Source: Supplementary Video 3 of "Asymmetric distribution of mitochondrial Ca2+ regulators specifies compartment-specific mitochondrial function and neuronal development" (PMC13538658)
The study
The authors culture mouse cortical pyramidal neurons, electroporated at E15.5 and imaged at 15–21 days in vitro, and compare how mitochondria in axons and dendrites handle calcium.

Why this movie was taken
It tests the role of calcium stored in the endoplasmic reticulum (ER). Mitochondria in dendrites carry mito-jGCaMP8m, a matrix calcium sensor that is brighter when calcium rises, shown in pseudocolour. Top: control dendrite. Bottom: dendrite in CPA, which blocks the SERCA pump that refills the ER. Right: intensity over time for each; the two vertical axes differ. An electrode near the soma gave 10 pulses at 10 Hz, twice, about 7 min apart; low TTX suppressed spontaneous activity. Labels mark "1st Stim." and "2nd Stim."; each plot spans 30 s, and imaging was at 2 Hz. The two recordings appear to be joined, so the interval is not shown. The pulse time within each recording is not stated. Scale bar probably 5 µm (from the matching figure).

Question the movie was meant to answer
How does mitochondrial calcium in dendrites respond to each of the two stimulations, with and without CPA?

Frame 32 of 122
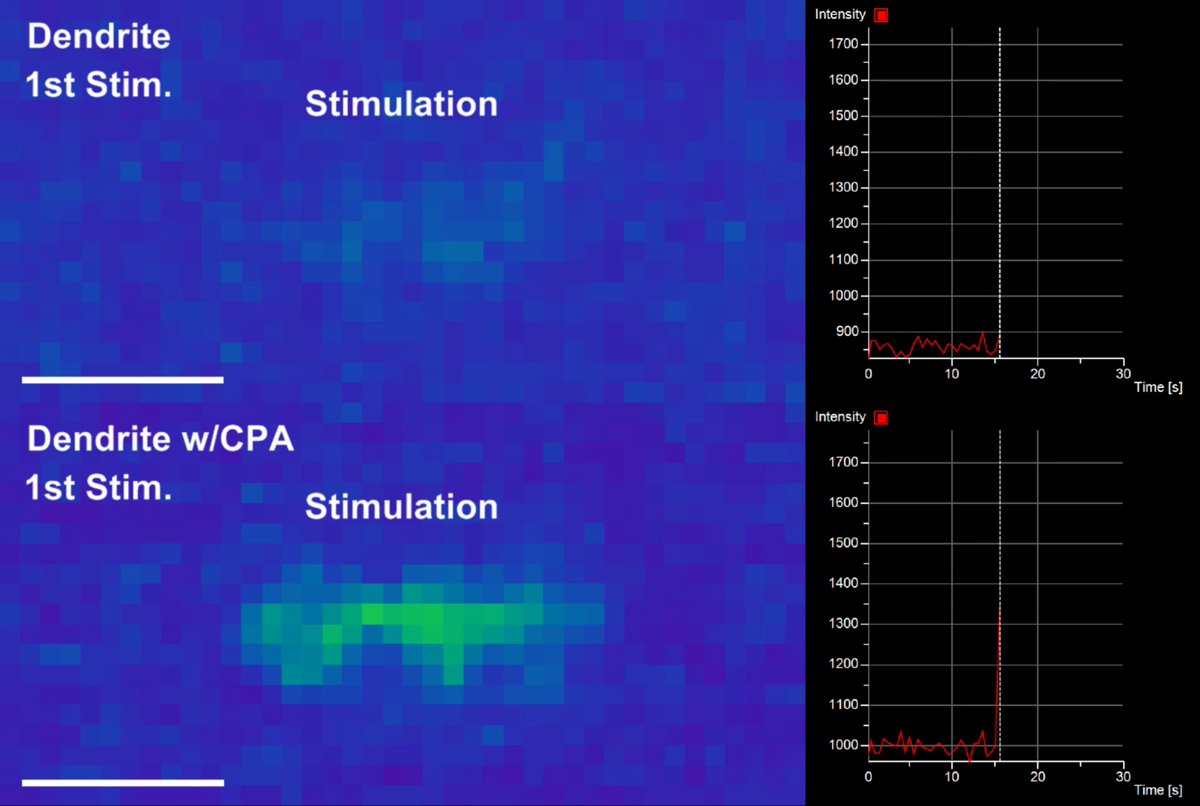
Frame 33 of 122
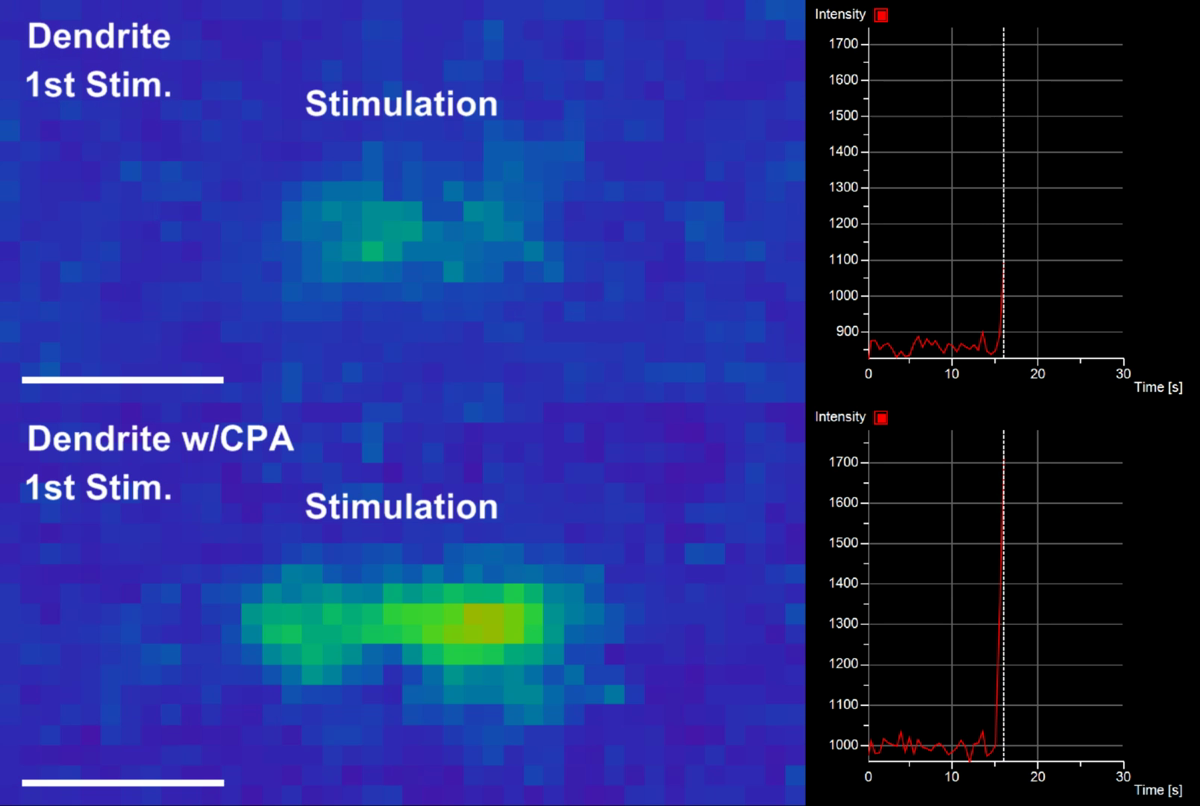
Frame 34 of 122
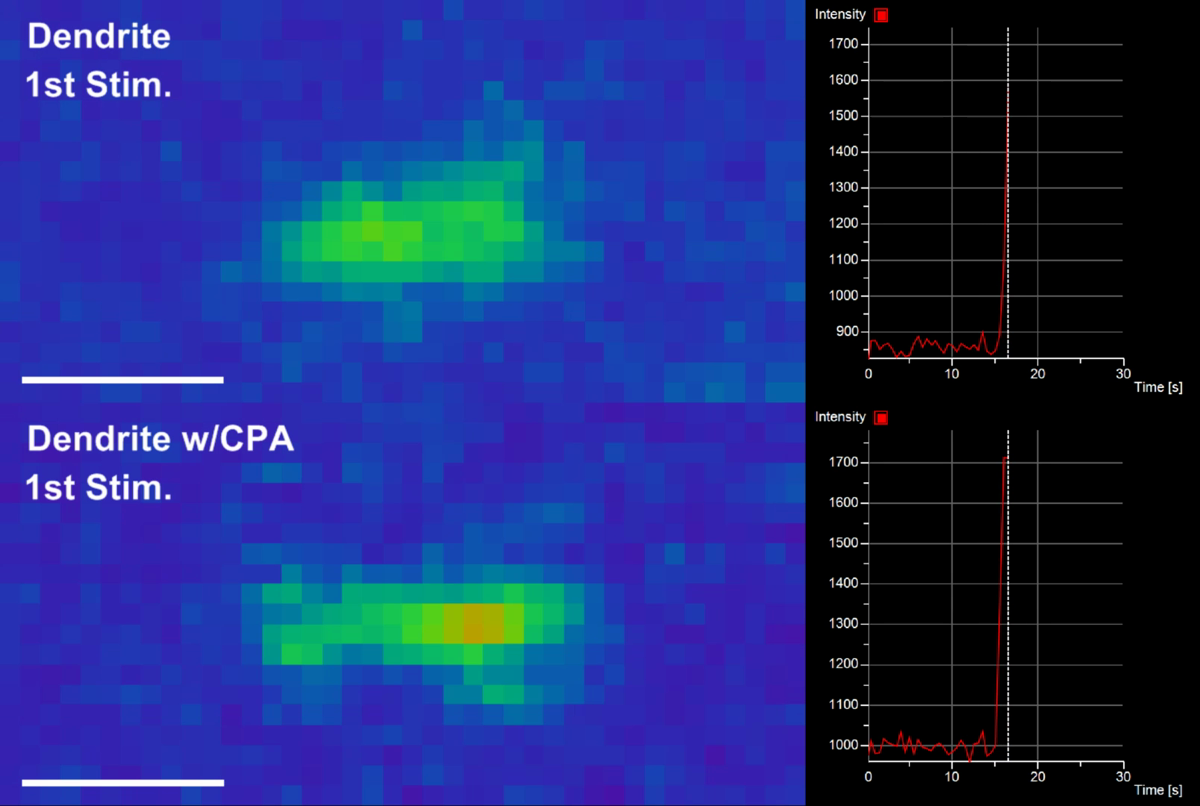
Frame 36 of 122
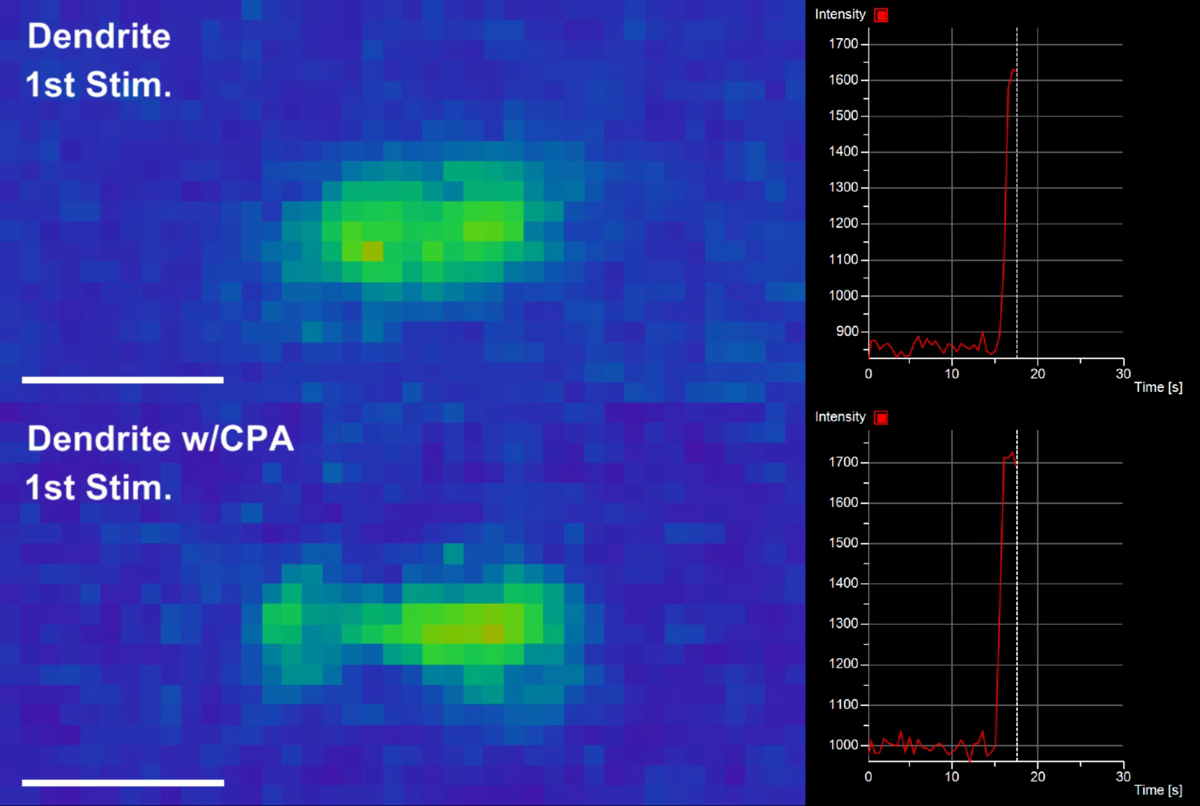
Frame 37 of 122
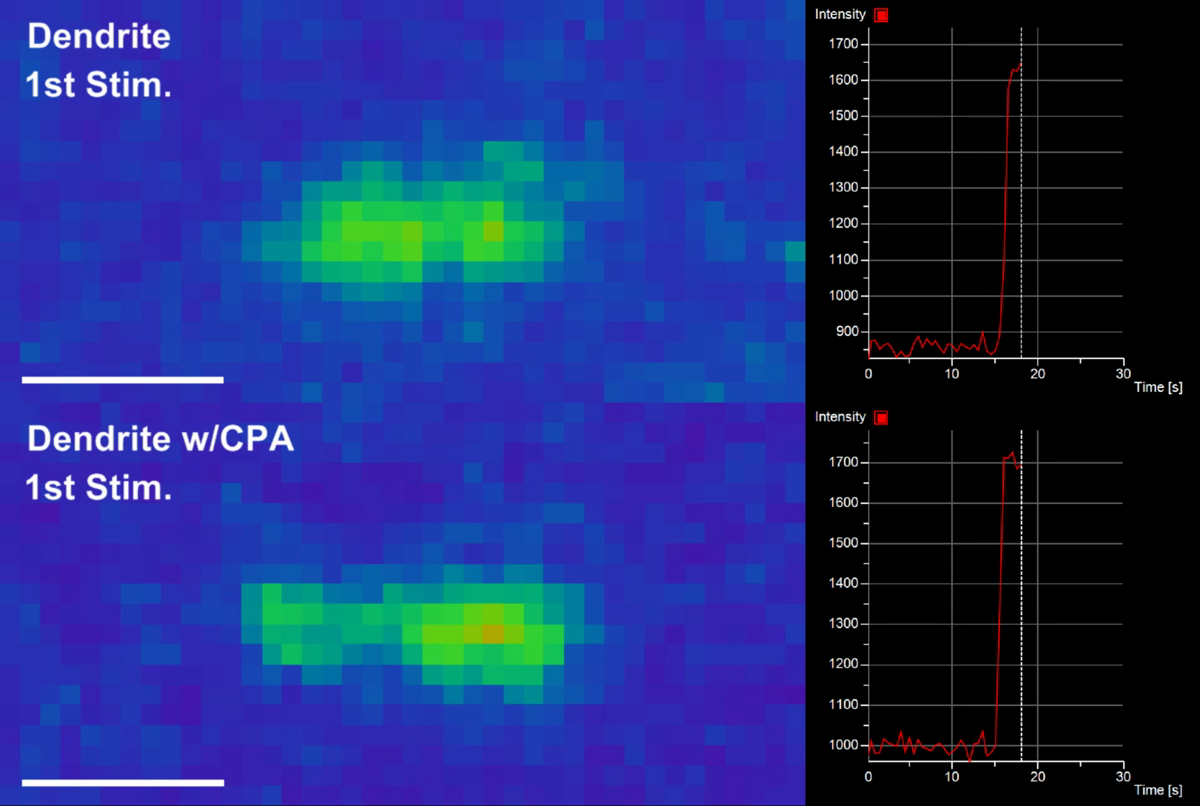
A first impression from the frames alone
Uptake under CPA goes from full size to nothing, with no partial response. The frames show a first gain of about 720 units and a second mean change under 2% of that, from the same resting level and with the row still visible. A partly drained store would be expected to give a smaller or slower response. Complete loss suggests (inference) a threshold: spike-driven calcium entry alone stays below what the native uniporter (gated by MICU1/MICU2) can use, and only ER release lifts local calcium above it. The movie also cannot tell whether the first train used up the store or whether about 7 more minutes in CPA let it leak empty. These are different mechanisms. Failed spiking, weaker channel entry, or lost mitochondrial membrane potential after the first load remain possible.

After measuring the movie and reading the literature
Dendrite mitochondria lose calcium uptake after store drains
With the pump that refills the internal calcium store blocked, mitochondria in both filmed normal dendrites (2 of 2) took up calcium strongly at the first burst of stimulation and not measurably at the second, as the source paper already reports, but other dendrites in its plots keep partial responses, so an all-or-none threshold is not shown.

First, what is missing. A threshold needs graded stimulation of a store-drained dendrite, and ER, cytosolic and matrix calcium in one cell. Neither is in these files. The one test that could be run, the spread of published second responses, speaks against strict all-or-none.

The observation holds in 2 of 2 filmed normal dendrites in CPA. Here the mitochondrial signal gains 729 on average at the first train and changes by -4.8 +/- 2.8 at the second, never leaving baseline noise; the row stays visible. In Video 5 the CPA control dendrite gains 794, then 14, its noise level. The same measurement finds second responses in the control dendrite (742 after 802), in 5 of 5 axons, four of them in CPA, and in the MICU1 (305 after 441) and MICU2 (286 after 547) dendrites.

This is the paper's own result: about 77% loss, explained by an emptied store. The supplement answers some of the first reader's questions in other cells. Dendritic ER calcium in CPA falls after the first train and stays down at 7 min (n=8), while control ER refills (n=7). Cytosolic peaks match between trains (n=20), which argues against failed spikes as the general cause. CPA had acted for over 5 min before a full first response, so the train, more than leak, probably emptied the store; a slow extra drift and the lack of an unstimulated CPA control leave leak open. Membrane potential after the trains is untested: the TMRM figure has no trains.

The threshold claim is therefore narrowed. Of 16 eye-read dendrite ratios in Supp Fig 1g, three are clearly partial (0.32, 0.44, 0.84) and eight exceed 0.1. The smallest values cannot be told from noise. MICU1 overexpression restores uptake, the reverse of what a simple raised gate predicts. Steep, graded uptake fed by local ER release fits at least as well. Threshold-like cytosol-to-mitochondria coupling was proposed earlier for cortical neurons (PMC6872662), and ryanodine did not alter somatic mitochondrial responses in slices (PMC8906805), so ER dependence should not be extended beyond dendrites in this preparation.

What is left as new is one weak lead. MICU2 second responses look split into two groups (16 and 13 of 30; one-mode p=0.04), but this is one of four uncorrected tests on dots read by eye, the CPA dendrite ratios do not reject one mode (p=0.09), and uneven expression would explain it.

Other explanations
1) Steep but graded uptake (cooperativity plus local ER-mitochondria transfer), no true threshold: about 65%. For: 3 of 16 partial ratios and the intermediate MICU2 dendrite. Against: nothing measured here separates it cleanly from a noisy threshold that varies between cells. 2) ER emptied by leak in CPA rather than by train 1: about 10% as main cause. Against: CPA was present over 5 min before imaging, yet train 1 gave a full response; the ER fall follows the train and peak v +7 min is n.s. For: a slow extra drift (about -0.5 to -0.7 in panel b), and no unstimulated CPA time control found. 3) Failed spikes or weaker entry in these cells: about 5%. No cytosolic sensor in the movie; group cytosolic peaks unchanged (n=20). 4) Lost membrane potential after the first load: about 5-8%, untested. TMRM in Supp Fig 7b is stable for 10 min, but without trains or CPA. Against: MICU1 and MICU2 dendrites respond again in CPA, 1 each. 5) Focus, drift, bleaching or splicing: about 2%; row visible, similar baseline, no repeated frames.

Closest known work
PMC13538658 (source, opened): same experiment, result and ER-store explanation; it does not claim all-or-none. Nearest other: PMC6872662 (opened in passages): in cortical neurons mitochondrial transients follow cytosolic ones only probabilistically, with a supra-threshold CaMKII signal proposed; robust at 13 Hz or more in culture. Same idea of threshold coupling; differs in having no ER depletion. PMC8906805 (opened in passages): one spike gives dendritic cytosolic but no mitochondrial calcium; somatic mitochondrial responses are unchanged by ryanodine, which goes against general ER dependence (soma, another drug). PMC9604040 (opened in passages): caffeine raises dendritic mitochondrial calcium; store depletion not tested in the passages read. The source's reference 24 on dendritic ER dependence was not found or opened. Left as new: only the unproven switch-like reading.

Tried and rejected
Small or late second response: none coherent by trace, hue or pixel. Display artefact and repeated frames: none found. Mis-scaled CPA axis of a check discarded. Two modes in CPA dendrite ratios: BIC prefers two Gaussians (-13.1 v -0.1), but this is a cluster at the floor plus three larger values, and the Silverman test does not reject one mode (p=0.09). TMRM figure opened to test membrane potential: it contains no trains. Seven searches found no earlier switch-like store result in dendrites; main figures could not be opened.

